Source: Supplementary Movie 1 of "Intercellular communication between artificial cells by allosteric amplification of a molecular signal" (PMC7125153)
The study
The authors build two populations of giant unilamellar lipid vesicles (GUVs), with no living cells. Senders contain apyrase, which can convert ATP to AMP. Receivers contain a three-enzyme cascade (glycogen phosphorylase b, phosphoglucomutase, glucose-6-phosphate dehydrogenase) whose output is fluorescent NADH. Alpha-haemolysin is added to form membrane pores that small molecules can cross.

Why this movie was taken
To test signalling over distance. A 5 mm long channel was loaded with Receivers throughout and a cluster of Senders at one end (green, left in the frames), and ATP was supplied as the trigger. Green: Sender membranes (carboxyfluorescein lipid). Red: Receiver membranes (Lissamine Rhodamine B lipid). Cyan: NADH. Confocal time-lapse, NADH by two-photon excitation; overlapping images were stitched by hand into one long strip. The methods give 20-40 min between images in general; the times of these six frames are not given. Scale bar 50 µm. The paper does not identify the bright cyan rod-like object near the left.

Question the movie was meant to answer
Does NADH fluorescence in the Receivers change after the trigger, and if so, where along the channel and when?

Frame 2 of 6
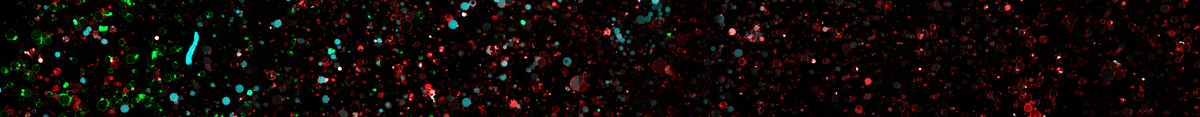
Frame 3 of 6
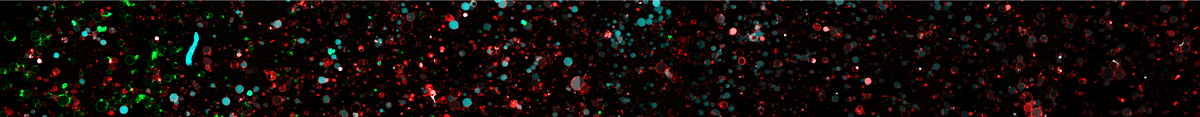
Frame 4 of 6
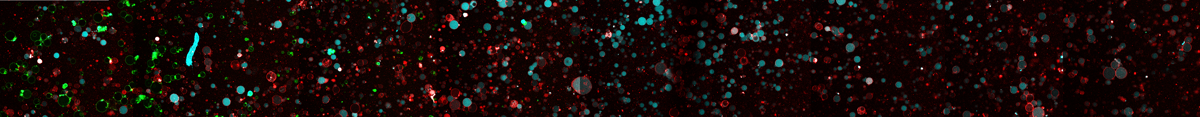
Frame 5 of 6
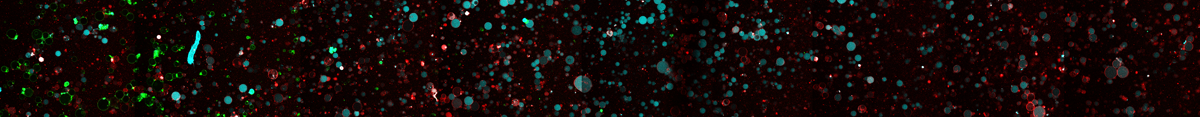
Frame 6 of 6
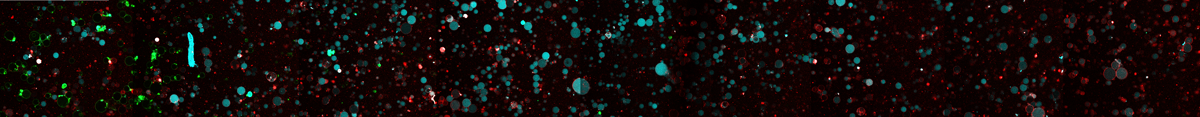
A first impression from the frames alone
Activation order is not monotonic with distance: many Receivers nearer the Senders fill after Receivers farther away. Seen: in frame 3 the stretch from the Sender edge to mid-channel still holds many dark, membrane-labelled Receivers, while many lumens beyond mid-channel already carry NADH signal. The nearer Receivers fill in place in frames 4-6, with the same neighbours. Inference: AMP arrival does not set their timing. Variable enzyme loading or few pores could explain the delay. So could local chemistry: phosphorylase b is known to be inhibited by ATP and glucose-6-phosphate, so the ATP/AMP ratio at each vesicle may matter as well as AMP level.

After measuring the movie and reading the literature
Many nearby receivers switch on after distant ones
In one channel of artificial cells, 51 of 101 tracked Receivers in a zone near the Senders switched on later than 96 of 103 Receivers just past the middle, although others in the near zone were among the first, so switch-on order does not simply follow distance.

This is one channel without an independent time-lapse repeat, and no test of mechanism can be run on it. What can be tested is the order in which Receivers switch on.

The movie is presented as a front that leaves the Senders. I tracked 352 lumens over 30 to 130 min. In a zone near the Senders (x299-579), 51 of 101 reached half-maximum after about 80 min; just past mid-channel (x579-811) only 7 of 103 did, and farther on 4 of 79. With a fixed brightness threshold, 43 of 77 near Receivers were lit at 70 min against 59 of 71 past mid-channel. At 30 min the order was the opposite, 27% against 8%. The front is thus visible among the first responders but does not describe the near population, which splits into an early and a late group.

Some results weaken this. The overall trend from x220 to the end is not significant (rho=-0.085, p=0.12). Early vesicles also occur past mid-channel (21 of 103 with T50<=1.5, near 25 of 101). With a looser onset cut and a high level the contrast shrinks or disappears. It is robust for the latest responders.

Several stitched tiles are repeated between time points, but not those compared. Movie 2, an unstitched zoom of the same zone, matches the strip in order and has 179 of 301 lumens late. It confirms the images but is not a replicate. Neighbours stay in place and examples fill where they lie, but an automated ring test failed.

The cause is inferred. Near the Senders, neighbours are no more alike than chance, which suits vesicle-level differences; the authors favour uneven pore insertion. That alone should produce late vesicles everywhere, so the near zone must differ in some way: delivery of vesicles or pores (my preference), local ATP inhibition, or unusually early far Receivers. Against a simple Sender-zone account, the late fraction is lower in the two Sender-rich tiles (0.20, 0.22) than in the next two (0.46, 0.45), and Movie 2 has a weak trend toward later onset near the Senders (rho=0.12).

The first reader's observation is confirmed for this channel; its claim that AMP arrival alone does not set timing is plausible but untested, since AMP was not measured. The paper plots the reversal weakly in Fig. 5b without discussing it. The nearest other paper opened, PMC11363350, reports nearer Receivers first. What remains new is the per-vesicle count. Deciding test: uniform AMP with a pore-permeable dye in a Sender-loaded channel, plus a no-ATP channel.

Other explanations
Local inhibition near Senders (ATP against AMP, or G6P), about 20%. For: the paper finds GPb inhibition above 5 mM ATP; ATP was added at one open end and might start locally high; the weak Movie 2 trend fits. Against: nominal ATP 2.6 mM; many of the earliest Receivers are in the same zone. Which end received ATP is not stated. G6P untested.

Far Receivers early rather than near ones late (flow at loading, AMP in the ATP, AMP-independent GPa background), about 22%. For: x635-1200 has median T50 of only 2.1 to 3.0 over 2.4 mm, which looks fast for diffusion (inference; the last tile is reused in frames 4-6, which can bias its T50 early). This experiment used high GPb (5 U/ml) and phosphate (10 mM), and the authors warn of background. Against: that background was slow in bulk, about 200 uM in 1 h at 3 U/ml and 5 mM phosphate. No no-ATP channel seen. It does not explain the two near groups.

Focus, drift, gain or stitching, about 10%. For: hand stitching, reused tiles, changed red background from frame 4, failed automated ring test. Against: compared tiles not reused; unstitched Movie 2 fills gradually; neighbours stay in place.

Size, about 3%: radii 10 vs 11 px (p=0.013), small.

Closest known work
Nearest: PMC7125153 (source, opened). Same experiment; reports heterogeneous lag and a front, and its kymogram weakly shows the reversal. What is left as new: the per-vesicle onset-versus-distance count for this one channel (late 51/101 near, 7/103 past mid-channel) and the two groups near the Senders.
PMC11363350 (opened, passages): Sender and Receiver GUVs in a channel with pH signals; nearer Receivers respond first. Differs: no near-late group in the passages read.
PMC11544697, PMC12930506, PMC9780837: abstract openings only, not opened; related vesicle communication or permeability. Six searches found no matching report in open PMC titles and abstracts.

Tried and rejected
Reused tiles as cause of the near plateau: rejected for x299-811, and by the ordered match of main frames 2-6 to Movie 2 frames 1-5.
Normalisation to own maximum as the cause: rejected by the fixed threshold.
Automated red-ring test at frame 1: failed. Late vesicles scored 1.15 (40% above 1.3), random places 1.19 (44%), early vesicles 1.41 (60%). It therefore does not show that the late group as a whole was outlined and in focus earlier. Filling in place rests on views, ten randomly chosen late vesicles of which most show an outline early (by eye, not blinded), and block matching.
Movie 2 lumens were measured at fixed positions without drift correction (frame shifts up to 1.6 px against a radius near 10 px).
Looser onset cut with the 70% level: contrast shrinks or vanishes.
Withdrawn from my first version: that half of near Receivers were 40 min or more later (33/101 had T50 after frame 4.5), and that the early near group preceded almost everything farther away (25/101 vs 21/103 with T50<=1.5).

